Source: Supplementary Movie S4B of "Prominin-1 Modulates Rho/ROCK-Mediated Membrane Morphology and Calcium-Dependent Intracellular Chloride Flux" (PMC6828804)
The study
The authors characterise the pentaspan membrane protein Prominin-1 (Prom1) in cultured cells, looking at cell shape and at intracellular chloride after calcium uptake.

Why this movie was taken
It belongs to a set in which mouse embryonic fibroblasts (MEFs) from Prom1 knockout embryos were transfected with a control, full-length Prom1 or Prom1-ΔKLAKY plasmid. This is the control (GFP) condition. Cells were in low-chloride medium with the chloride indicator MQAE, which chloride quenches, so brighter means less chloride; the calcium ionophore A23187 (5 µM) was added to provoke calcium uptake. The supplement lists S4B as the MQAE channel and S4A as the GFP channel of this condition; the signal is shown in green, so which channel this is cannot be confirmed from the frames. Single panel, confocal. 16 frames; the assay was imaged at 1 min intervals, but no clock is printed and the ionophore frame is not marked. Scale bar 10 µm.

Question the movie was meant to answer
Does the fluorescence of a control-transfected Prom1 knockout cell change over time in this assay, and how?

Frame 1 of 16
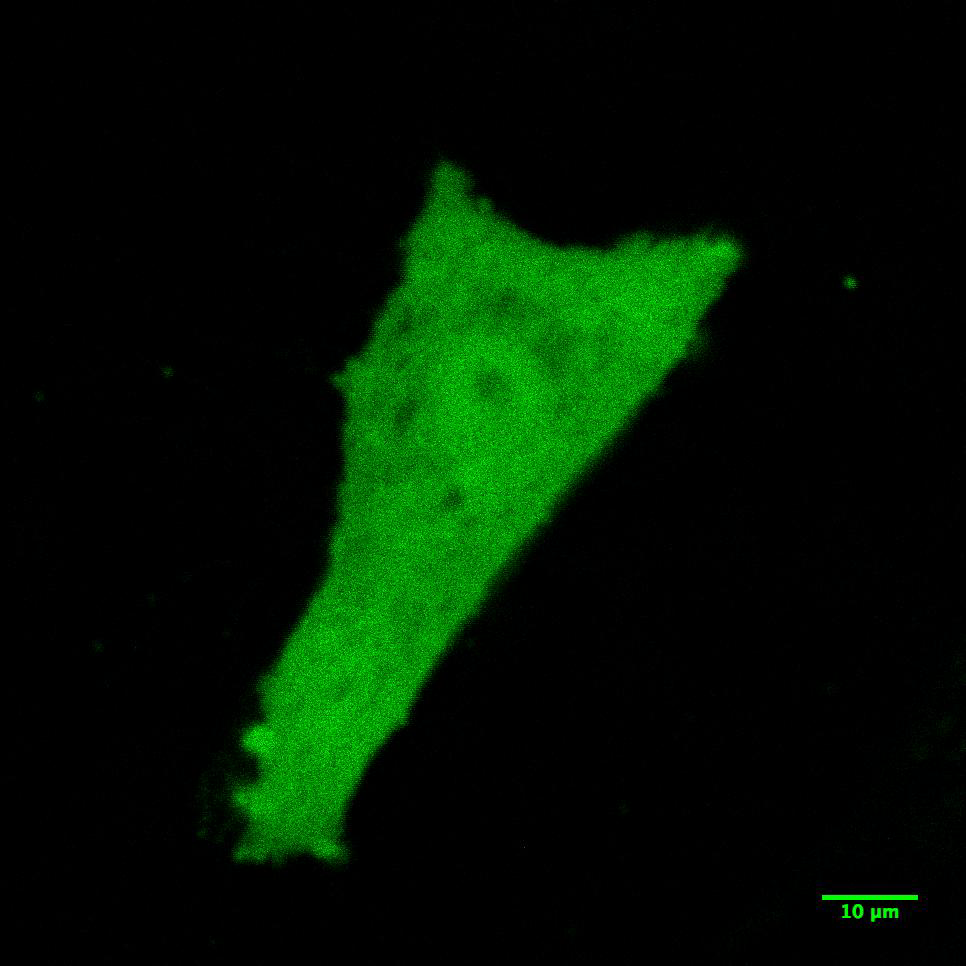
This is a single mouse embryonic fibroblast lacking Prominin-1, a cholesterol-binding membrane protein of cell protrusions, and carrying only the GFP control plasmid. Chloride crosses a fibroblast's plasma membrane through channels and cotransporters, some of which open when cytosolic calcium rises. In low-chloride medium, calcium let in by A23187 should drive chloride out if such channels work, and MQAE would then brighten.

The signal here is probably GFP, despite the supplement's list. It fills the nucleus and cytoplasm almost evenly, as a small soluble protein does, whereas the companion recording of this same cell (S4A) shows a granular cytoplasm and dim nucleus, the pattern of the paper's MQAE-only movie. The two labels may be swapped. This movie would then report cell shape and GFP level, not chloride.

The cell is spread, adherent and about 83 µm at its longest, with a broad end drawn into two corners, probably anchored by adhesions with a contractile edge bowed between them. The narrow end already bears small rounded protrusions, possibly blebs, beside a very faint film that could be a thin sheet on the substrate. A sharp, filled outline argues for an intact membrane, the dim central spot in the nucleus is probably a nucleolus, and smaller dim patches are probably organelles that exclude GFP. Whether ionophore is already present is unknown.

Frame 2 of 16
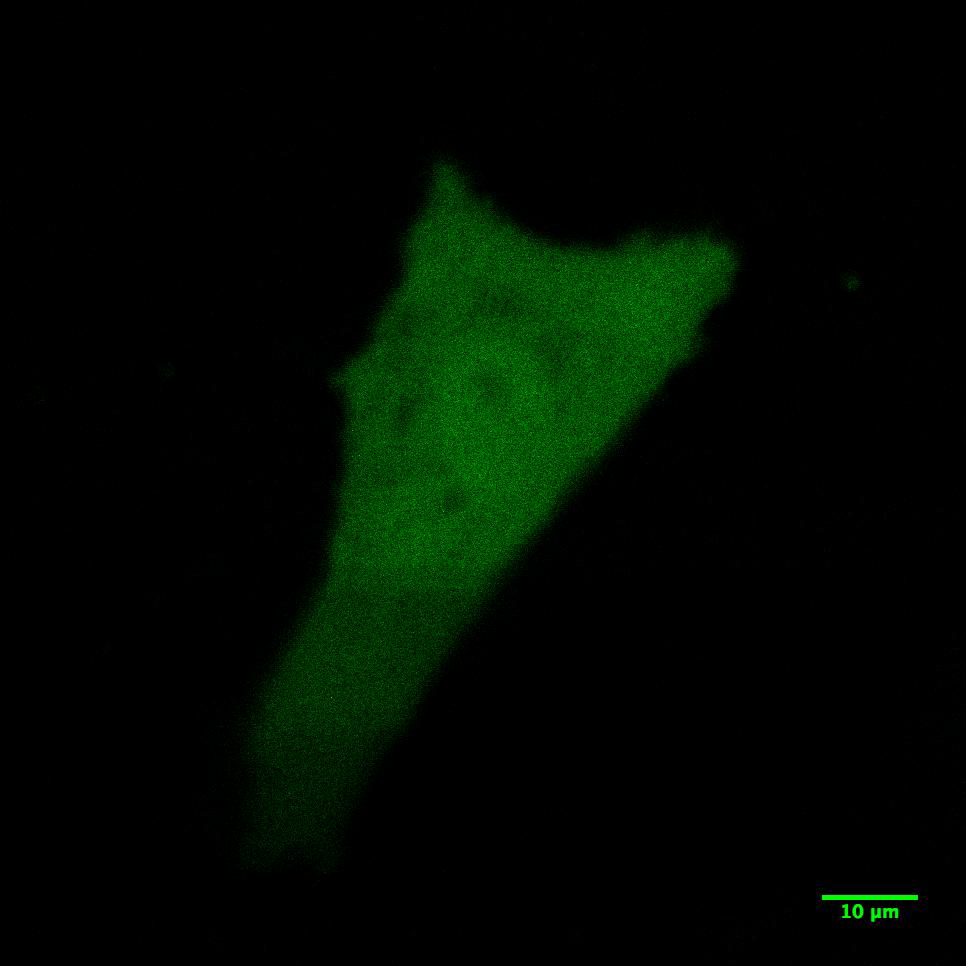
The fibroblast has probably not changed its GFP content here, although its signal falls to about half in the broad end and to 20–30% in the narrow end. The narrow end does not fade gradually: brightness drops across a band of only about 4 µm, as if something interrupted the scan partway. Free GFP diffuses throughout the cytoplasm within seconds and could not hold such a step, and neither could chloride.

Debris outside the cell dims too, and the narrow end blurs as it fades, so the focal plane probably slipped during the scan, perhaps when solution was added; bleaching could contribute but would not blur the edges. The cell keeps its broad corners, bowed edge and overall length, with no sign of detachment or collapse. The rounded protrusions can no longer be resolved, which does not show that they retracted. This drop therefore cannot be read as a calcium or chloride response, though it may mark the moment the dish was disturbed.

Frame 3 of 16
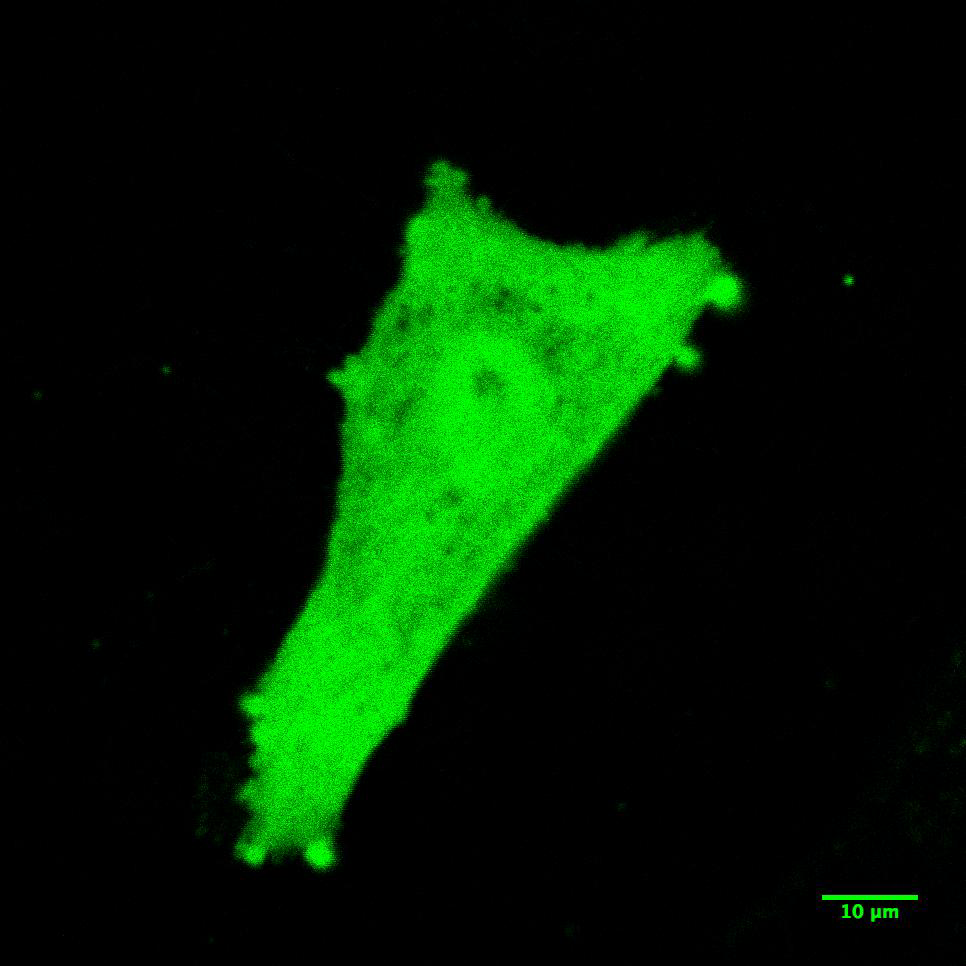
The fibroblast is probably pushing out blebs, where membrane separates from the actin cortex and cytoplasmic pressure inflates it. Rounded bulges about 3–4 µm wide now stand at one broad corner and just below it. Frame 1 showed only a faint haze at the lower site, so that bulge may have begun outside the focal plane and its onset is uncertain. The other broad corner is knobbly, and the narrow end bears distinct spheres. In a colon cancer line, a related calcium ionophore prolonged bleb expansion and enlarged blebs [PMC7817837], so A23187 could be acting, though other stresses also cause blebs. GFP fills the bulges without visible leakage, so their membrane is probably intact.

The signal rises throughout the cell to about 1.4 times frame 1, nearly equally at both ends. Debris also brightens and becomes sharper than in frame 1, so better focus explains at least part of the rise and argues against bleaching as the main cause of the frame 2 drop. If this is GFP, the rebound carries no information about chloride.

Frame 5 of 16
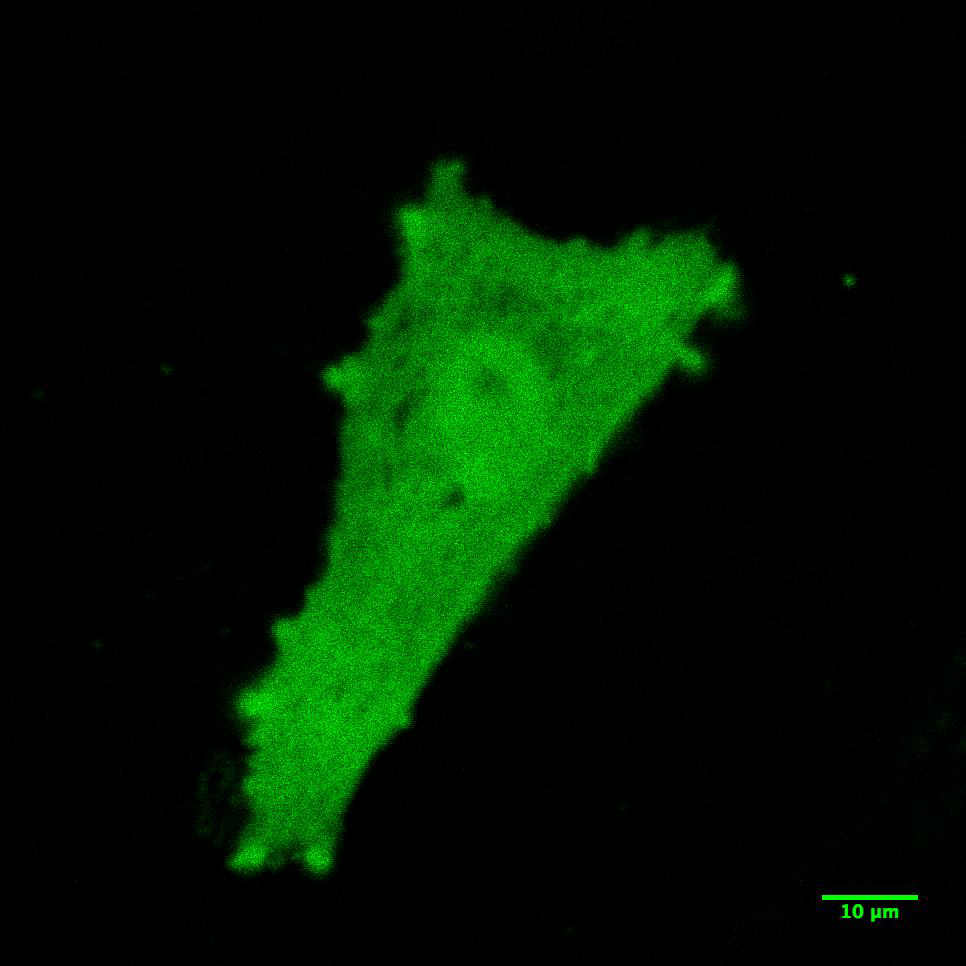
The fibroblast keeps remodelling its surface and begins to spread slightly while its signal falls. The fade is stepwise, about 16% and then 18%, and similar in nucleus, cytoplasm and bulges. It is already clear at frame 4, when the bulges are still round and sharp, so focus alone does not explain it. Debris also weakens, though it softens a little too. That pattern suits GFP bleaching or lower excitation with some focus drift. GFP also dims in acid, so a fall in cytosolic pH is possible, but nothing here measures pH.

The surface changes mainly in the second step: the round blebs at the broad corner become flattened or pointed, new small bumps break the previously smoother sides, and the outlined area grows by about 5%. In other cells, blebs retract as actin reassembles beneath the membrane [PMC7817837], so these may be turning over. Their blurred rims suggest that part of the change is the focal plane leaving them. The fibroblast stays spread, so its main adhesions probably hold.

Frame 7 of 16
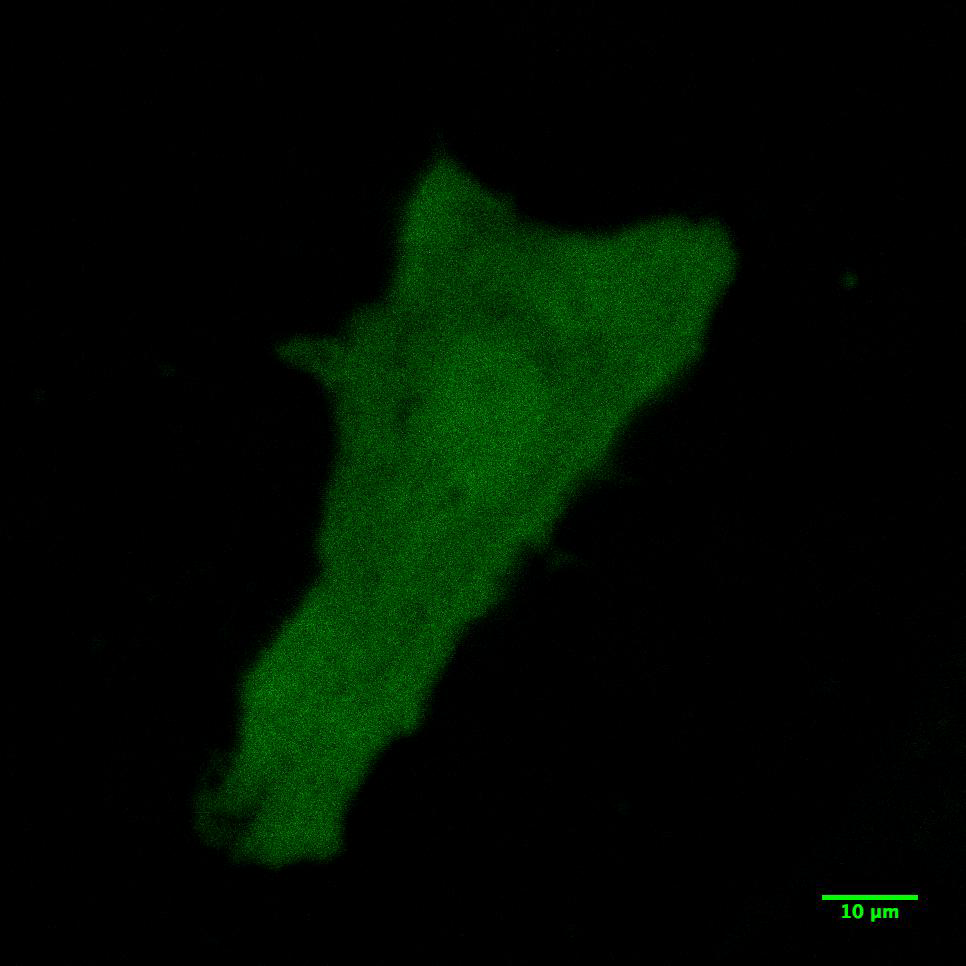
The fibroblast appears to stop blebbing and spread thin sheets from its margin, mostly in the step to frame 6, when its outlined area grows by about 9%. The knobs at the broad corner give way to a rounded margin that fills the gaps between them. On the opposite side a bump becomes a tapered process whose tip lies about 4 µm farther out, and the narrow end broadens beside a faint loop. In the companion recording, the process and new margins are dim and poor in organelles, as lamellae are in other fibroblasts. Probably actin has rebuilt the cortex under the blebs and driven flat protrusions outward.

A focal plane nearer the substrate could produce part of this by hiding blebs and revealing sheets already there. The nucleolus fades from view by frame 7, and in the companion the nuclear shadow fills in, which suits such a shift. Real spreading and refocusing cannot be fully separated.

The signal falls by about 12%, then 42% at frame 7, where debris also blurs and dims, so focus probably deepens that drop on top of bleaching. If this is GFP, the fall says nothing about chloride, and the filled, spread cell shows no sign of rupture.

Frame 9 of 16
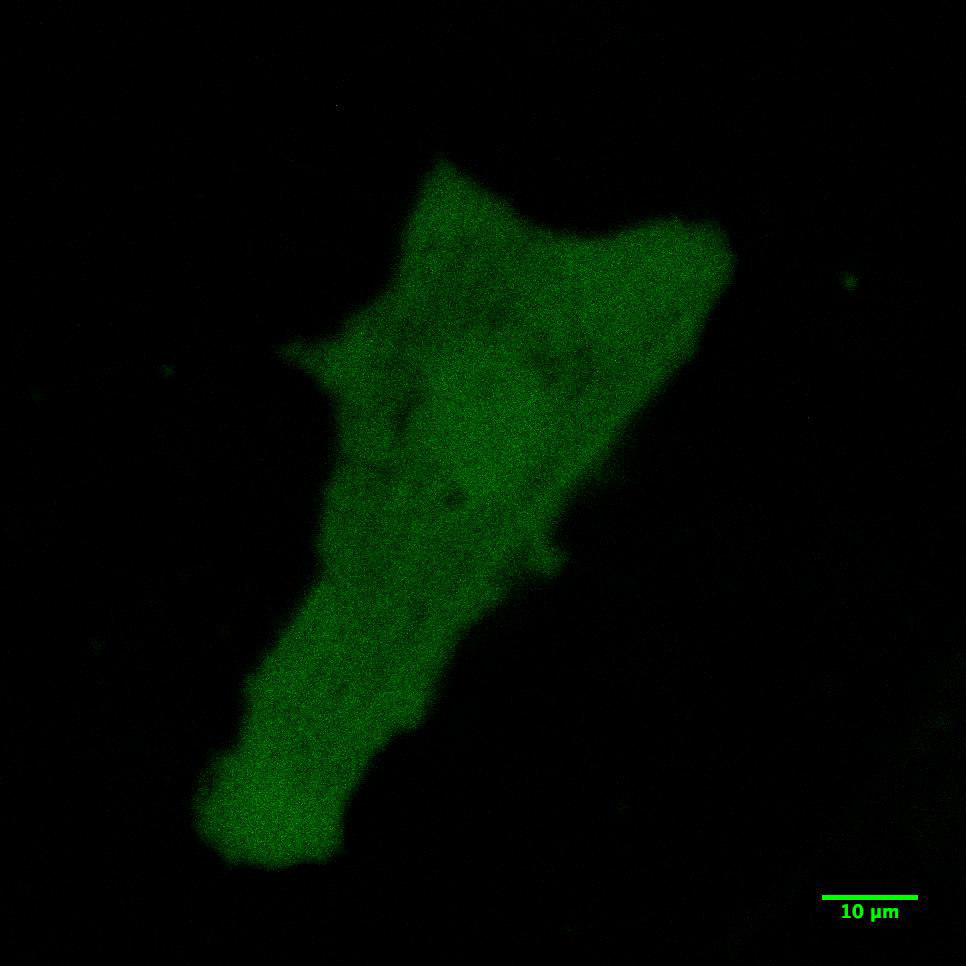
The fibroblast fills out its narrow end and keeps smoothing its outline, in keeping with the blebbing having subsided. By frame 8, GFP-filled cytoplasm occupies the gap inside the faint loop, making a broad rounded lobe: its signal rises from about a third of the cell body's at frame 7 to about two thirds, then nearly three quarters at frame 9. The lobe's outer margin barely moves, so this looks less like outward crawling than a thin sheet thickening, or settling into the focal plane as membrane flattens against the substrate. Opposite the tapered process, a faint, seemingly separate fleck becomes visibly joined to the cell as a small knob. The process itself thins while its base widens, and its tip stays roughly in place, perhaps held by an adhesion.

The signal falls again by about a fifth at frame 8, then recovers by about 13% at frame 9 as dim organelle-like patches sharpen and debris brightens slightly, so focus probably explains that rebound. Neither change can be read as chloride movement if this is GFP.

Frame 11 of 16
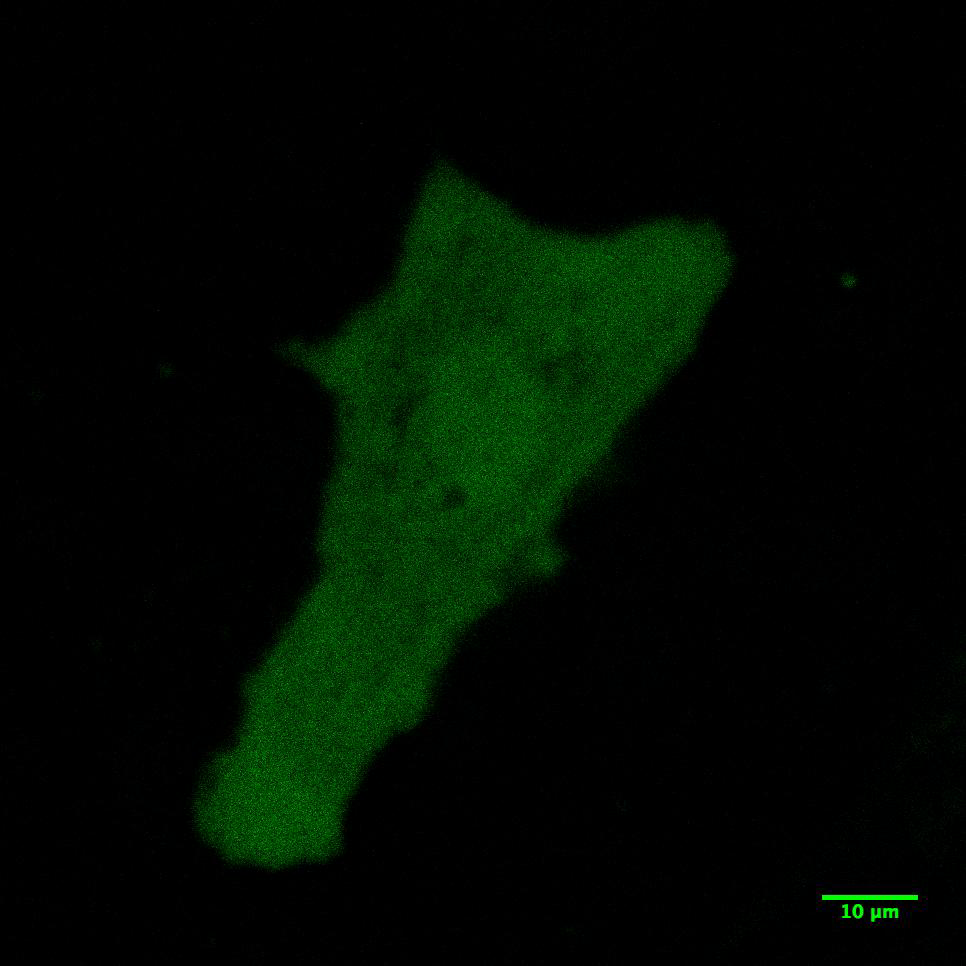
The fibroblast has settled into a nearly steady shape, with no renewed blebbing over these two frames. Its broad corners, bowed edge, tapered process and side knob hold their places, so adhesions and a re-formed actin cortex probably now balance the cell's contractility. At the narrow end the lobe's outer margin stays put while its signal gains only slightly on that of the cell body, probably the last of the earlier thickening or flattening. Small dim patches beside the nucleus become more distinct and shift slightly, as organelles that exclude GFP might, although a small focus change could do the same.

The signal drifts down by only about 3% per frame, much more slowly than in the steep drops before frame 9. The cell therefore retains much of its soluble GFP, which argues against gross membrane rupture. Repeated imaging at the same interval cost little here, so steady bleaching alone does not readily explain the steeper earlier falls, some of which came with defocus.

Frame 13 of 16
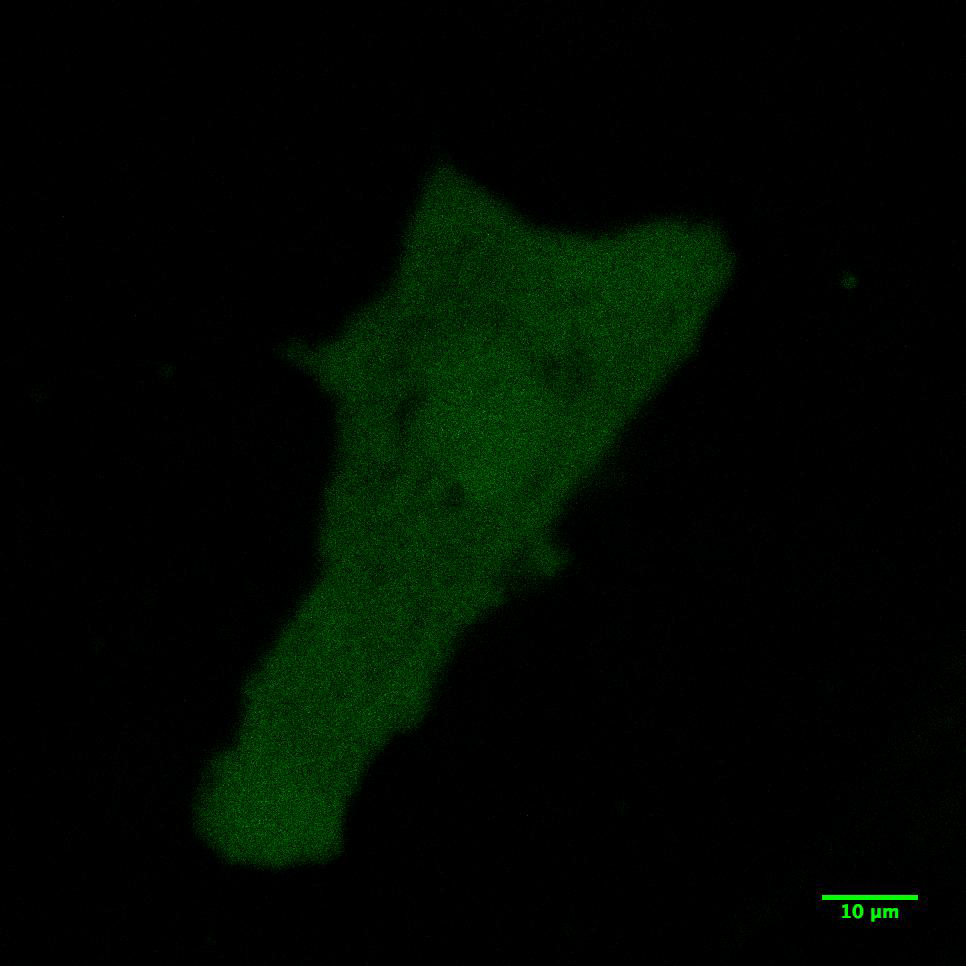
The fibroblast holds its shape but loses signal again, so the near-plateau at frame 11 was a pause and not a settled level. Its corners, bowed edge, tapered process, side knob and broad lobe stay in place through both steps, with no new blebs, which suggests that adhesion and cortical tension remain balanced.

The fade is about 9% at frame 12 and 13% at frame 13. The nuclear region dims less than the surrounding cytoplasm and narrow end, so it now stands out slightly. Free GFP passes through nuclear pores, so this small difference need not mean movement into the nucleus. More probably, the nucleus lies in the thickest part of the cell and loses less signal when focus drifts, as the softer edges and debris at frame 13 suggest. Bleaching probably adds to the fade. A fall in cytosolic pH would also dim GFP, but is not measured here, and the signal gives no reading of chloride.

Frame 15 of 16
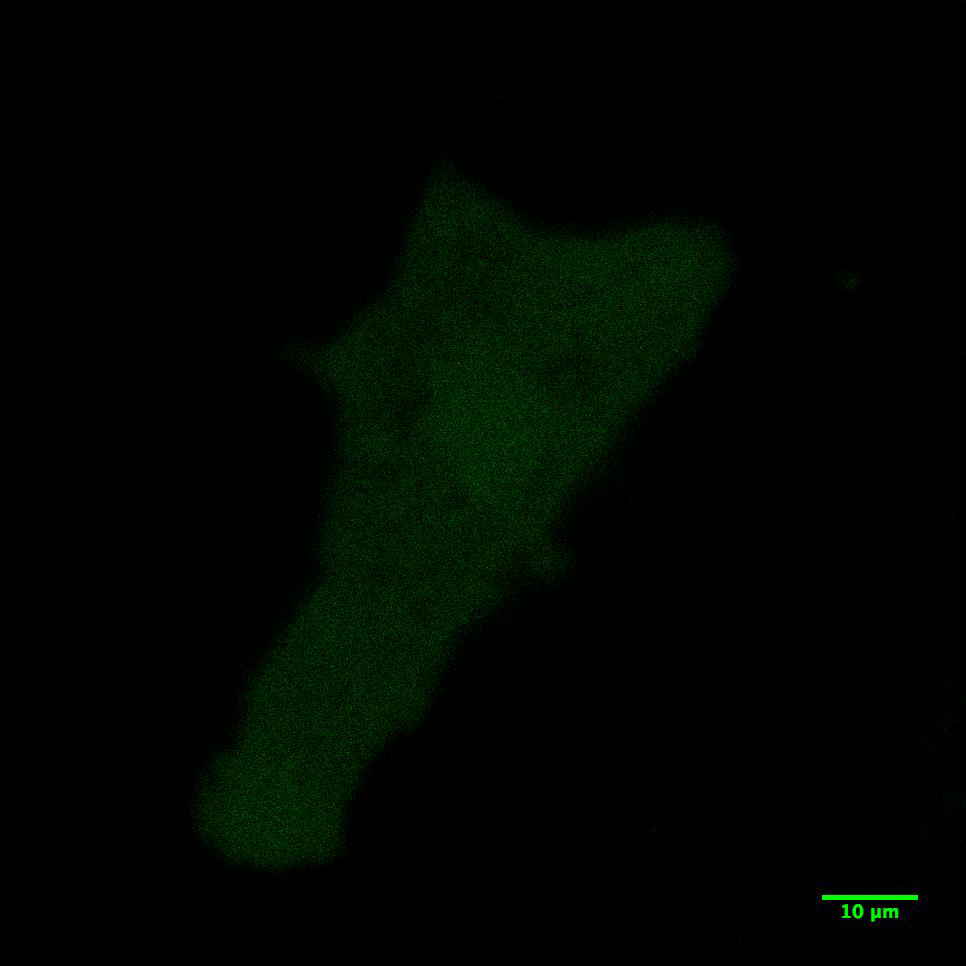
The fibroblast keeps its spread form while its signal drops by about 40% in two similar steps, so the fade does not come from the cell rounding up or detaching. The corners, bowed edge, tapered process, side knob and lobe hold their places, and no blebs return, so adhesions and cortex probably still balance tension.

The loss runs through nucleus and cytoplasm alike, slightly less in the nucleus. It is already clear at frame 14, when the organelle-like patches and knob can still be made out, so focus alone is unlikely to cause it. At frame 15 edges and patches soften, and defocus probably adds to it. Debris fades too, favouring bleaching, weaker excitation or focus drift over a change inside the cell. Slow escape of GFP, a sizeable protein, would need a damaged membrane, and the intact outline gives no sign of one. Acidification could contribute unseen. If this is GFP, the fall cannot be taken as chloride gain.

